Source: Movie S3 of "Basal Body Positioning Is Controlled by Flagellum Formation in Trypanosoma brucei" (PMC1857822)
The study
The authors use inducible RNAi against flagellum and basal body components in cultured procyclic (insect-stage) T. brucei, and ask how the basal body at the base of a new flagellum comes to its position during the cell cycle. A trypanosome keeps its old flagellum while it builds a new one. Flagella are attached along most of their length to the cell body, with the distal tip free at the anterior end. The tip of the growing new flagellum is held against the side of the old one by a small structure, the flagella connector.

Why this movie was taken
It is part of the description of flagellar beating in control cells. It shows one live control cell with an old and a new flagellum, in culture medium. Single greyscale panel, apparently phase contrast; no fluorescent marker. No labels, clock or scale bar are visible in the frames supplied; frame interval and scale are not stated.

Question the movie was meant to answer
How does the new flagellum beat, and what, if anything, does its distal end do relative to the old flagellum meanwhile?

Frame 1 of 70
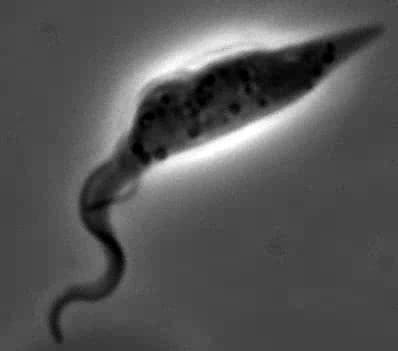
This is a procyclic trypanosome partway through duplicating its motility apparatus, with the old flagellum still at work while a new one is built. Each flagellum grows from a basal body, leaves the flagellar pocket toward the cell posterior and runs forward attached to the cell body. Dynein-driven sliding of axonemal microtubules bends it, and in trypanosomes waves usually travel from tip to base, pulling the cell along flagellum-first. New axoneme is added at the distal end, which the flagella connector holds against the old flagellum, so the growing tip is both a construction site and a mechanical anchor. The movie tests whether the new flagellum beats under that constraint, and whether its tip stays fixed or moves along its neighbour.

Here the tapered posterior and granule-rich body lead into a narrow anterior, from which the old flagellum extends with about one and a half bends, consistent with an active wave. A thin loop standing off the narrow anterior, and a faint line beside the opposite flank of the body, are candidate flagellar segments; the latter may be the new flagellum, but phase halo obscures it. Neither the connector nor the basal bodies can be resolved, and one frame cannot show beating or wave direction.

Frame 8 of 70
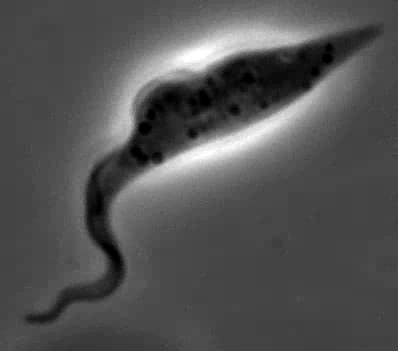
The old flagellum is beating, but large movement is concentrated at its distal end. The tip swings from bent back to extended outward, then returns and swings out again, while the large bend behind it barely moves. Dynein activity is therefore clearly deforming the tip, but those bends are not visibly travelling to the base. This corrects my first reading: most of the one and a half bends I took for an active wave are a near-static curvature. The tip changes so much between frames that wave direction cannot be read, and the cell makes no net progress, perhaps because it is held to the glass.

The anterior flank of the body also flexes: its bulge changes outline, ending rounder with a deeper notch behind it, and nearby granules shift while the posterior stays put. A thin line follows this bulge, probably an attached flagellum bending the cell cortex, and possibly the new one. The loop by the narrow anterior is gone by the next frame, so it was a transient shape; no new-flagellum tip or connector can be identified yet.

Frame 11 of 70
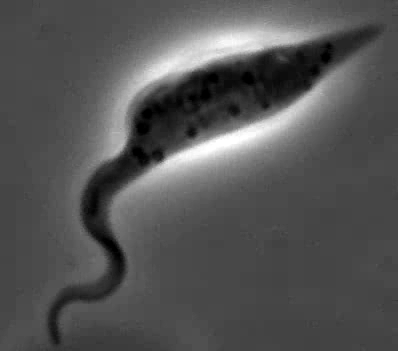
The old flagellum keeps beating at its distal end: the tip goes from extended to bent back, out again and back once more, alternating every frame. Its beat is therefore probably too fast for this sampling, so these poses give neither its true frequency nor its wave direction. The large bend behind the tip still hardly moves.

The body's flank is deforming more slowly. The notch behind the anterior bulge stays deep for one frame, then shallows and is almost smoothed out. Nearby granules move outward with the cortex, while those by the opposite flank hardly shift, so the bending force is local. An attached flagellum probably pushes and pulls the elastic subpellicular microtubule corset there, and the faint line along the bulge fits that. The notch flattens rather than travelling steadily, so it shows no clear wave.

In the narrow anterior, a dark strand lies along the outer curve, then appears to cross the cell, then merges with it. This is probably a flagellum shifting, but neither a new-flagellum tip nor its sliding can be identified.

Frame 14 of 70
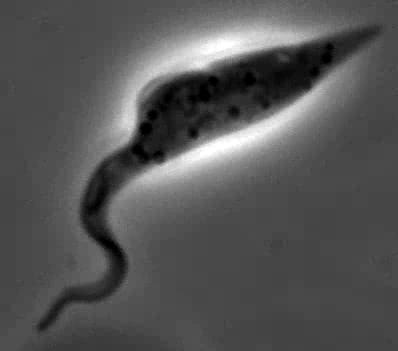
An attached flagellum is probably sending a bend toward the posterior along the body's anterior flank, the tip-to-base direction usual for trypanosomes. The flank starts almost smooth; a notch then forms behind the bulge, deepens, and moves rearward with each frame before becoming shallower. The bulge's leading edge and nearby granules also shift, while the opposite flank stays still. This revises my earlier view that the notch showed no travelling wave, although sparse sampling could still mislead on direction.

The old flagellum's tip stays bent back for three frames, then extends outward, so its every-frame alternation was not a fixed rhythm. The large bend behind it hardly moves as the flank deforms. The flank bend is therefore unlikely to have travelled from that tip, which favours a separately beating new flagellum, though the old flagellum's attached part remains possible.

In the narrow anterior, a dark strand separates from the outer margin, leaving a paler strip between. It may be a flagellum lying alongside, but no connector or sliding tip is resolved.

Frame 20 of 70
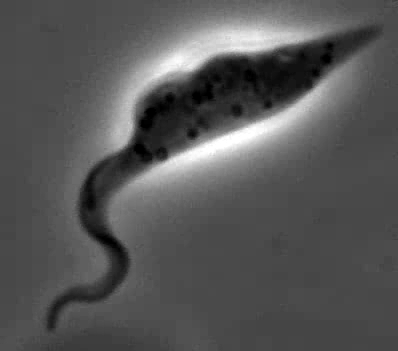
The new flagellum is probably beating in the narrow anterior while its distal end stays on the old flagellum but slides along it toward the body. A dark strand first crosses the narrow anterior, then a thin loop arches off the inner side with both ends still meeting the cell. It is gone one frame later, and the strand is back along the outer curve by the end. A free tip would swing outward, so a closed loop fits a bend trapped between body attachment and the flagella connector. The loop resembles the one in the first frame, so it is better read as a recurring bend than the one-off shape I described.

The strand's dark end does not keep its place. Frame by frame it draws back along the old flagellum by about 4% of the granular body's length, leaving a longer pale stretch that looks like the old flagellum alone, and is still displaced when the strand lies along the outer curve. A shift kept through these different poses favours sliding over a rotating shaft, although the connector itself is unresolved.

On the flank, the notch fades as the cortex behind it bows well outward, probably because displaced shaft length is taken up in the bend there; a new notch then forms nearer the anterior. The old flagellum's large bend barely moves while its tip flexes modestly.

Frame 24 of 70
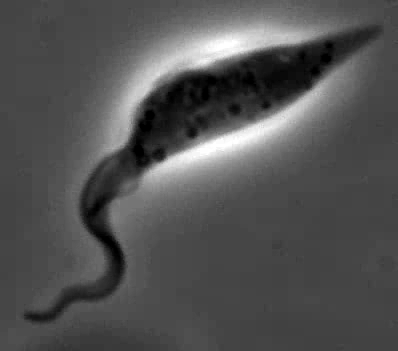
The new flagellum's distal end probably slides back out along the old flagellum as the next loop opens. The candidate strand's dark end starts displaced toward the body, moves a little distally while the strand lies near the outer curve with a paler strip beside it, and is near its earlier place when the strand crosses the cell and a loop bulges from the inner side. The earlier retreat is therefore reversed within a few frames, which suits a connector that holds the tip yet moves along its neighbour, as the connector is known to do during flagellum growth [PMC4731218]. Here the movement goes both ways and much too quickly to be growth.

One frame later the loop is smaller and blurs into a pale lobe. This is at least the third loop at about this place, so a bend recurring behind a held end is more likely than a free tip, although an attached flagellum lifting a fold of cell cortex could look similar. The old flagellum's tip stays bent back as the loop appears and swings outward only in the next frame, so its large swing did not produce the loop.

On the flank, the notch shifts slightly rearward and flattens, while a thin rim over the bulge stands off and then settles. This is compatible with a tip-to-base bend fading as the cortex relaxes. The connector remains unresolved.

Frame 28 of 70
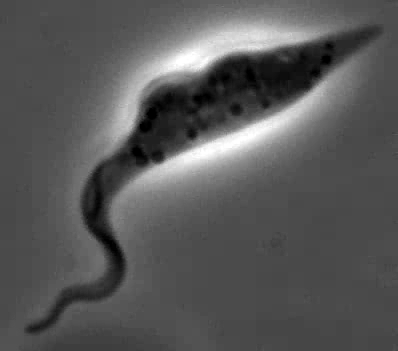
The anterior loop and the flank notch now look like two phases of one beat, probably of the new flagellum. When a loop arches off the narrow anterior, the flank is nearly smooth. One frame later the loop is gone, the candidate strand lies nearer the outer curve, and the flank is deeply notched. The notch then moves slightly rearward and shallows, the flank smooths as a smaller loop appears, and a deep notch returns with the loop gone. This rearward shift supports a tip-to-base wave. The roughly three-frame recurrence may be a sampling alias.

Granules beneath the notch shift with the cortex while the opposite flank stays still, so the bending force is local. The old flagellum's tip is extended outward at the first loop but partly bent back at the second, and its large bend hardly moves, so its tip does not set this rhythm. The loop's recurrence at one site fits a held distal end, which now keeps its place after the earlier excursion; the connector is unresolved.

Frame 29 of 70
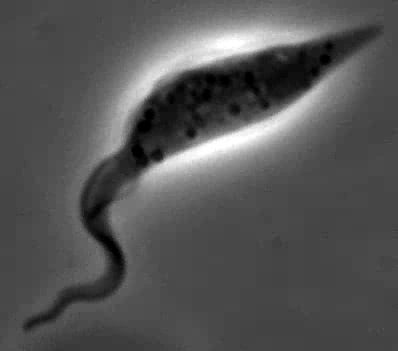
The new flagellum has probably moved from the flank-bending phase of its beat back to the anterior-loop phase, this time in a single frame. The deep notch disappears as the cortex there fills outward, while the hump behind it sinks inward, leaving a smooth flank. Nearby granules rearrange with the cortex, but those by the opposite flank barely move. Dynein-driven bending probably deformed the attached cortex, and release of that bend, helped by elastic recoil of the microtubule corset, would restore its outline.

At the same time, the candidate strand in the narrow anterior now appears to cross the cell, and a faint pale lobe lies on the inner side, where the loops recur. This supports the two-phase reading, although the notch vanishes too quickly to show wave direction here. The old flagellum's tip stays extended and its large bend hardly changes, so neither drives this switch. The fixed site still suits a tethered distal end, but no connector or tip sliding is visible.

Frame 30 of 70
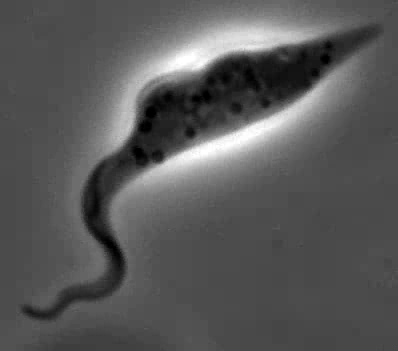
The new flagellum has probably returned to the flank-bending phase of its beat. Within one frame the smooth flank becomes a bulge, a deep notch and a hump behind it, while the pale lobe on the inner side of the narrow anterior disappears and the candidate strand lies back along the outer curve. The loop-to-notch order seen before therefore repeats, strengthening the two-phase reading, though the notch appears too abruptly to show wave direction.

A thin, paler rim stands off the granule-rich cytoplasm over the bulge and runs toward the notch. It is probably the attached flagellum with a fold of cortex, bending the microtubule corset outward at the bulge and inward at the notch. Granules shift under the hump and bulge, while the opposite flank barely changes.

The old flagellum's tip curls this time, but its large bend hardly moves, so no wave visibly links tip and flank. A held distal end remains plausible, with no connector or sliding resolved.

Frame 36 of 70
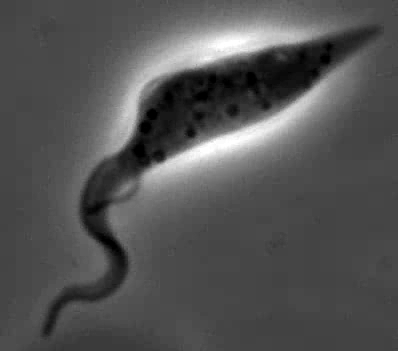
The new flagellum probably runs through one beat here slowly enough to follow, with a fresh bend building anteriorly as the previous one fades along the body. The flank goes from deeply notched to nearly smooth and back to deeply notched; the second notch then shallows over three frames, edging slightly rearward, until the cortex is smooth. Over the same frames the candidate strand leaves the outer curve of the narrow anterior, crosses the cell and opens into a large thin loop. This order suits a tip-to-base wave, though sampling could still alias it.

The loop encloses clear medium, and its distal foot continues into the crossing strand, which favours a bent flagellum over a cortical fold. An earlier, smaller loop met the cell at almost the same place, so the distal end looks held, with no measurable sliding and no resolved connector. Loops come five frames apart, notches three, so the roughly three-frame recurrence I noted is not fixed. The old flagellum's tip swings in and out with its large bend almost still.

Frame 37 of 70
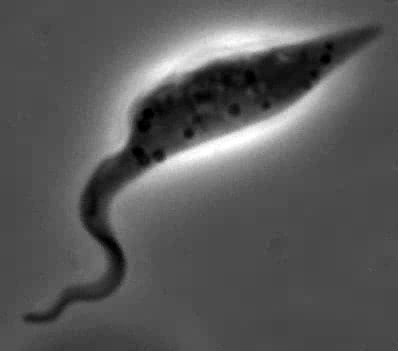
The new flagellum has probably passed from its anterior-loop phase to the flank-bending phase again, within one frame. The large loop collapses completely, leaving a smooth inner side to the narrow anterior, and the candidate strand lies back along the outer curve. Meanwhile the smooth flank gains a small, shallow notch, the anterior shoulder of the bulge pushes forward, and the thin rim over it disappears. This loop-then-notch order fits a bend moving toward the base and loading the microtubule corset, but the bend was not caught in transit.

Granules under the shoulder shift slightly outward with it, while those by the opposite flank stay put, so the force is again local. The strand is darkest on the outer curve close to where it crossed over before, which suits a held distal end; no sliding or connector is resolved. The old flagellum's tip swings outward with an extra small bend, yet its large bend barely moves, so no wave visibly links it to the flank.

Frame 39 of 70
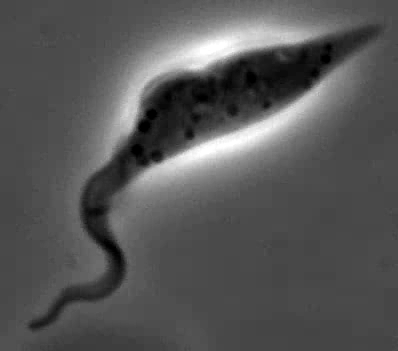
The new flagellum is probably carrying one bend toward its base while the next begins near its held tip. The shallow flank notch moves rearward and deepens as a hump rises behind it; one frame later it is slightly farther back and shallower. This continuous shift catches the bend in transit, which the last note could not, and supports a tip-to-base wave, with sampling still a caution.

The bulge's anterior shoulder retreats rearward too, carrying its two large granules, and a thin rim lifts off the bulge, probably the attached flagellum and cortex straining the microtubule corset. The opposite flank stays still.

In the narrow anterior, the candidate strand stays along the outer curve while the notch deepens, then crosses to the inner side as the notch shallows, with no open loop yet. It crosses close to the earlier place, so a held distal end remains likely, but neither connector nor sliding is resolved. The old flagellum's tip flexes while its large bend barely moves.

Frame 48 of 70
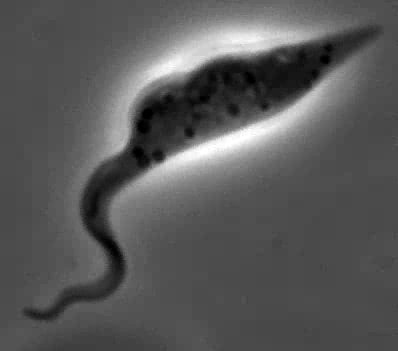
The new flagellum is probably beating repeatedly between an end held on the old flagellum and its attachment along the body. The flank starts almost smooth, becomes deeply notched with a hump behind while the candidate strand lies near the outer curve, then smooths as the strand crosses the narrow anterior and opens into a thin loop. The flank is then deeply notched, only shallowly notched as the strand crosses without a clear loop, and deeply notched again with the strand back on the outer curve. A second, smaller loop follows over a nearly smooth flank, and by the end the notch has returned with the loop gone. Local granules shift with it, while the opposite flank stays still. The alternation fits successive bends passing along one shaft, but no single bend is followed continuously, so direction is not shown here.

The strand crosses at nearly the same place each time, though its angle changes. A held end with a flexible shaft explains this best; any shift of the end is too small to separate from its changing angle, and the connector is unresolved. Meanwhile the old flagellum's tip swings between extended and bent back out of step with the loops, its large bend almost unchanged, supporting independent beating.

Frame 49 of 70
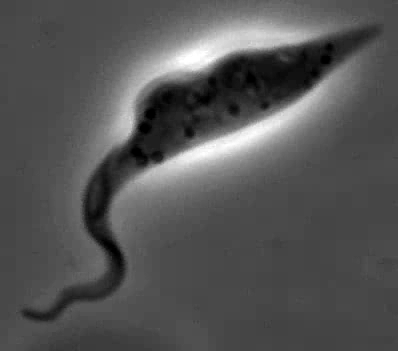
The new flagellum is probably carrying a bend toward its base while starting the next one near its held distal end. The deep flank notch moves clearly rearward and becomes broader and shallower, and the hump behind it shifts back too. This is again a bend caught in transit, supporting a tip-to-base wave. The bulge's anterior shoulder draws rearward with its two large granules, and a pale rim stands off its top, probably where the attached flagellum lifts the cortex. Granules near the opposite flank stay put.

In the narrow anterior, the candidate strand now separates from a dark line along the outer curve, leaving a paler strip that closes again distally, close to the usual crossing place. Two flagella bowed apart but joined at the new one's tip would look like this, though the connector is unresolved and no sliding is visible.

The old flagellum's tip and large bend barely change during all this, which is strong support for independent beating.

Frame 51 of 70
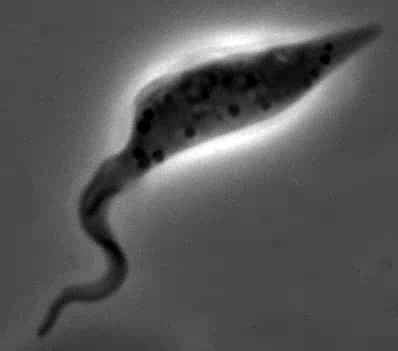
The new flagellum probably completes the bend that was in transit while its next bend forms and passes near the held tip. The flank notch becomes shallower and moves slightly rearward, then fades into an almost smooth outline with at most a faint dip farther back. This extends the tip-to-base reading, and the elastic microtubule corset probably restores the body's shape as the bend leaves. A pale rim still stands off the anterior bulge, where the attached flagellum may be lifting the cortex, while the opposite flank stays still.

In the narrow anterior, the strand that bowed away from the outer curve next crosses the cell and opens into a faint loop on the inner side. The loop then disappears, leaving an oblique strand. Its distal end remains near the usual crossing place, so tethering is likely, with no sliding or connector resolved.

The old flagellum's tip is unchanged as the loop opens and swings only afterwards, again favouring independent beating.

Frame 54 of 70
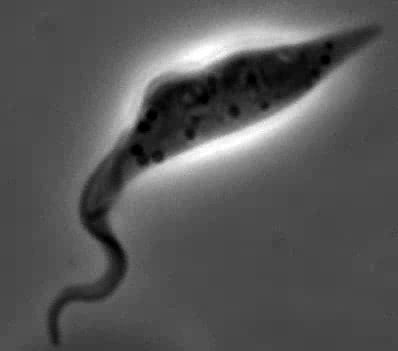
The new flagellum is probably still beating between a held tip and its body attachment, and it now seems to carry two bends at once. As the candidate strand moves to the outer curve of the narrow anterior, the flank becomes notched with a hump behind. Both then return almost to their starting pose, before a second notch forms, farther rearward, while the strand crosses sharply and runs back along the inner side. Loop and notch are therefore not strictly alternating phases, as I suggested, but probably successive bends on one shaft. With a smooth flank between them, the two notches cannot be treated as one travelling wave.

The bulge's anterior shoulder retreats as the second notch forms, while the opposite flank stays still, so the cortex bends locally. The strand's distal foot remains near its usual crossing as its shaft reorients, fitting a tethered tip; no connector or sliding is resolved. The old flagellum's tip lifts outward, then bends back, its large bend almost unchanged.

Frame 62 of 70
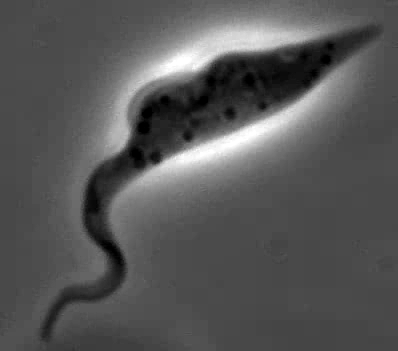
The new flagellum is probably beating through more than one cycle between an end held on the old flagellum and its attachment along the body. The candidate strand moves from its sharp crossing to the outer curve of the narrow anterior, lifts away with a faint loop, swings oblique, then opens a clear loop that collapses into a faint lobe before the strand returns outward. The loops arise at one place although the shaft angle changes, so its distal end is still probably held, with no sustained sliding and no resolved connector.

The flank notch lies near the anterior bulge when the strand is outward or oblique, and farther back and shallower with the two loops, which again suits successive bends on one shaft. In the later frames it stays deep at one place while the strand is still moving, so this interval gives no sure wave direction. At the end the body's anterior shoulder pushes forward under a wide pale rim, pinching the junction with the narrow anterior; the attached flagellum is probably straining the cortex there.

The old flagellum's tip swings repeatedly, extended at the faint loop, bent back at the clear one and outward again as that loop collapses, while its large bend stays almost still, again suggesting independent beating.

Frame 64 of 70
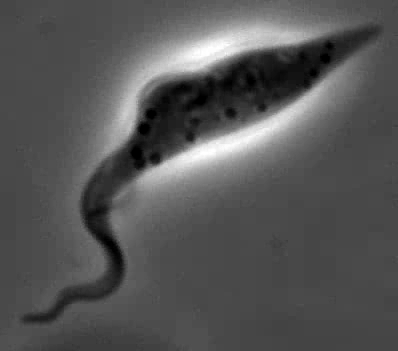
The new flagellum probably starts another bend near its held distal end while the previous one moves off along the body. In the narrow anterior, the candidate strand peels away from the outer curve, leaving a paler strip. It then crosses sharply, and a faint loop opens on the inner side. The crossing foot stays at nearly the same place while the shaft reorients, which fits a tethered tip, although no connector or sliding is resolved.

On the flank, the bulge's front edge retreats, releasing the pinched junction with the narrow anterior. The notch shifts slightly rearward while still deep, then shallows as the hump behind it sinks. This modestly supports a tip-to-base wave, with the microtubule corset probably springing back as the bend fades. The opposite flank stays still.

The old flagellum's tip moves little as the strand peels away and swings outward only as the loop opens. Its large bend barely changes, so it is unlikely to have started the new bend.

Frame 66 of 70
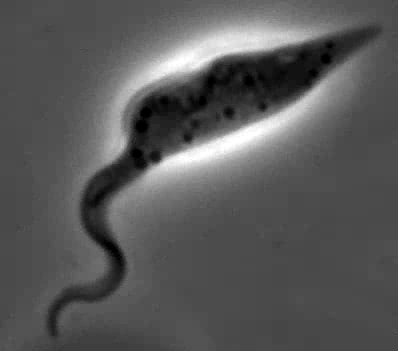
The new flagellum probably carries its bend out of the anterior-loop phase and back into bending the body's flank, and its distal end begins to slide toward the body. The loop first persists almost unchanged for one frame, its foot already slightly nearer the body. By the next it has gone, and the candidate strand runs obliquely through the narrow anterior. Its dark end has drawn back along the old flagellum by about 5% of the granular body's length over the two frames, to about the limit of the earlier retreat. Oblique strands in the intervening beats ended farther out, so a tilting shaft explains this less well than sliding, though the connector is unresolved.

The bulge's front edge starts forward while the loop persists, then advances further under a widening pale rim, carrying its two large granules. Behind it the notch deepens against a steep hump without moving rearward, so this interval gives no wave direction. The attached flagellum is probably straining the microtubule corset locally, since the opposite flank stays still.

The old flagellum's tip also barely moves at first, then bends back as the loop disappears. This coincidence could reflect uneven frame timing, so it is no test of independent beating.

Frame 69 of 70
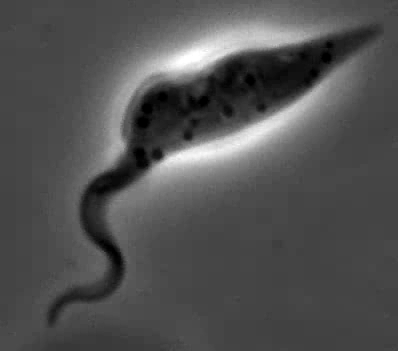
The new flagellum's distal end is probably sliding steadily back along the old flagellum toward the body. The candidate strand's dark end moves bodyward in every frame, a further 7% or so of the granular body's length, and is now well beyond the earlier retreat. The stretch it leaves becomes as pale as the old flagellum alone. A shaft merely crossing over a fixed tip should leave dark overlap there, so sliding is the better reading, with the end never swinging free. The connector is unresolved, but one that grips yet moves would allow this; whether the new flagellum's own bending pulls the tip back cannot be told.

The body's anterior shoulder meanwhile becomes rounder under a sharper pale rim that now reaches the notch, and the notch deepens. The displaced shaft length is probably taken up in a larger bend over the body, lifting the attached cortex. The hump's front face slopes back, steepens, then slopes back again, so no wave direction can be read, and no loop opens.

The anterior granules shift slightly toward the notched flank, including those near the opposite flank. The anterior body therefore flexes a little as a whole, not only at the cortex. The old flagellum's tip straightens gradually while its large bend barely moves, so the old flagellum provides a nearly fixed track.

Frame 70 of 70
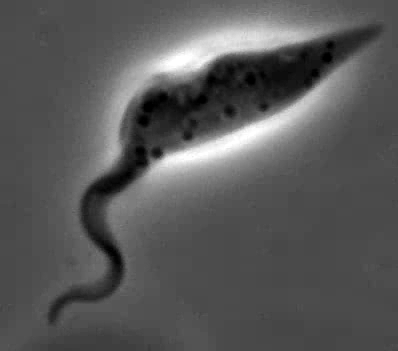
The new flagellum is probably still loading the body's flank, with its distal end paused in the retracted position and no new bend starting there. The hump behind the notch rises and its front face steepens, while dark cytoplasm withdraws from beneath the notch, leaving a paler zone below the cortex. The pale rim narrows over the anterior shoulder and ends in a small lip at the notch, so the attached flagellum is probably bending a fold of cortex sharply there. The notch does not travel rearward, so this step gives no wave direction.

The candidate strand's dark end hardly moves in this step. It does not spring back to its former place, though, and the old flagellum beyond it stays bare, so the retreat just seen is probably a real displacement of the tip, not one brief pose. The old flagellum is almost unchanged as the flank deforms, favouring a local bending force. The movie ends with a new flagellum that beats separately, its tip probably still connected to the old flagellum but able to slide along it; the connector itself is unresolved.

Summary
This trypanosome keeps its old flagellum working while it builds a new one. Dyneins bend each axoneme, and attachment passes that force to the microtubule corset under the cell surface. The old flagellum's tip swings throughout, but its large proximal bend hardly moves, and the cell makes no net progress.

The new flagellum, identified only by inference, probably beats in repeated bends. Its candidate strand crosses the narrow anterior and arches into loops (clearest at frames 1, 16, 23, 31, 36, 43, 47, 50, 58 and 64-65), while the neighbouring flank is notched and then smoothed. The flank notch shifts rearward in frames 11-14, 33-35, 37-39 and 48-49, supporting tip-to-base bends, although sampling could alias direction. Loops and notches often alternate, but at frame 54 two bends seem to coexist. The strand's dark end always lies on the old flagellum, yet changes place: it draws back toward the body in frames 15-19, returns by 23-24, stays near one site until 64, then retreats steadily to 69 and pauses at 70. No frame interval is given.

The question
The new flagellum probably beats in repeated bends that strain the body, independently of the old flagellum's tip: the flank changes while the old flagellum barely does in frames 48-49 and 69-70. Reversed, base-to-tip waves cannot be excluded at this sampling; trypanosomes can switch to them [PMC6737910].

Its distal end never swings free, but it is not fixed. It probably slides along the old flagellum in both directions: back by about 4% of the granular body's length in frames 15-19 and out again, then back by about 12% in frames 64-70. Similar poses of the strand end at different places, and the stretch it leaves becomes as pale as bare old flagellum, so sliding explains this better than a rotating shaft. The flagella connector is known to move with the growing tip along the old flagellum [PMC4731218]; here the shifts reverse and accompany beating, so growth alone cannot explain them. The connector itself is unresolved, so a held but mobile tip is an inference.

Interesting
1. The two retreats of the tip coincide with the strongest outward bowing of the flank (frames 16-20 and 66-70). Shaft length displaced from the anterior may be taken up in larger bends over the body, so a sliding tip could relieve or redirect force that otherwise reaches the cortex and perhaps the basal bodies. The coincidence is clear but rests on two events; cause and transmission to basal bodies are speculation. Track labelled connector, tip and basal bodies at high speed, in control cells and in RNAi cells with paralysed flagella.

2. The loop at frame 36 encloses clear medium, so part of the new flagellum may be free between its body attachment and its held tip. Connector-held growth may therefore run ahead of attachment-zone assembly. Moderate confidence; a cortical fold could mimic it. Test with labelled axoneme and attachment-zone proteins, or electron microscopy.

3. The old flagellum's large bend stays nearly still while its tip beats. Adhesion to glass, or mechanical loading by the connector, could block waves there. The stillness is clear, its cause unknown. Compare single-flagellum cells, connector-deficient cells and cells suspended away from glass, using high-speed imaging.

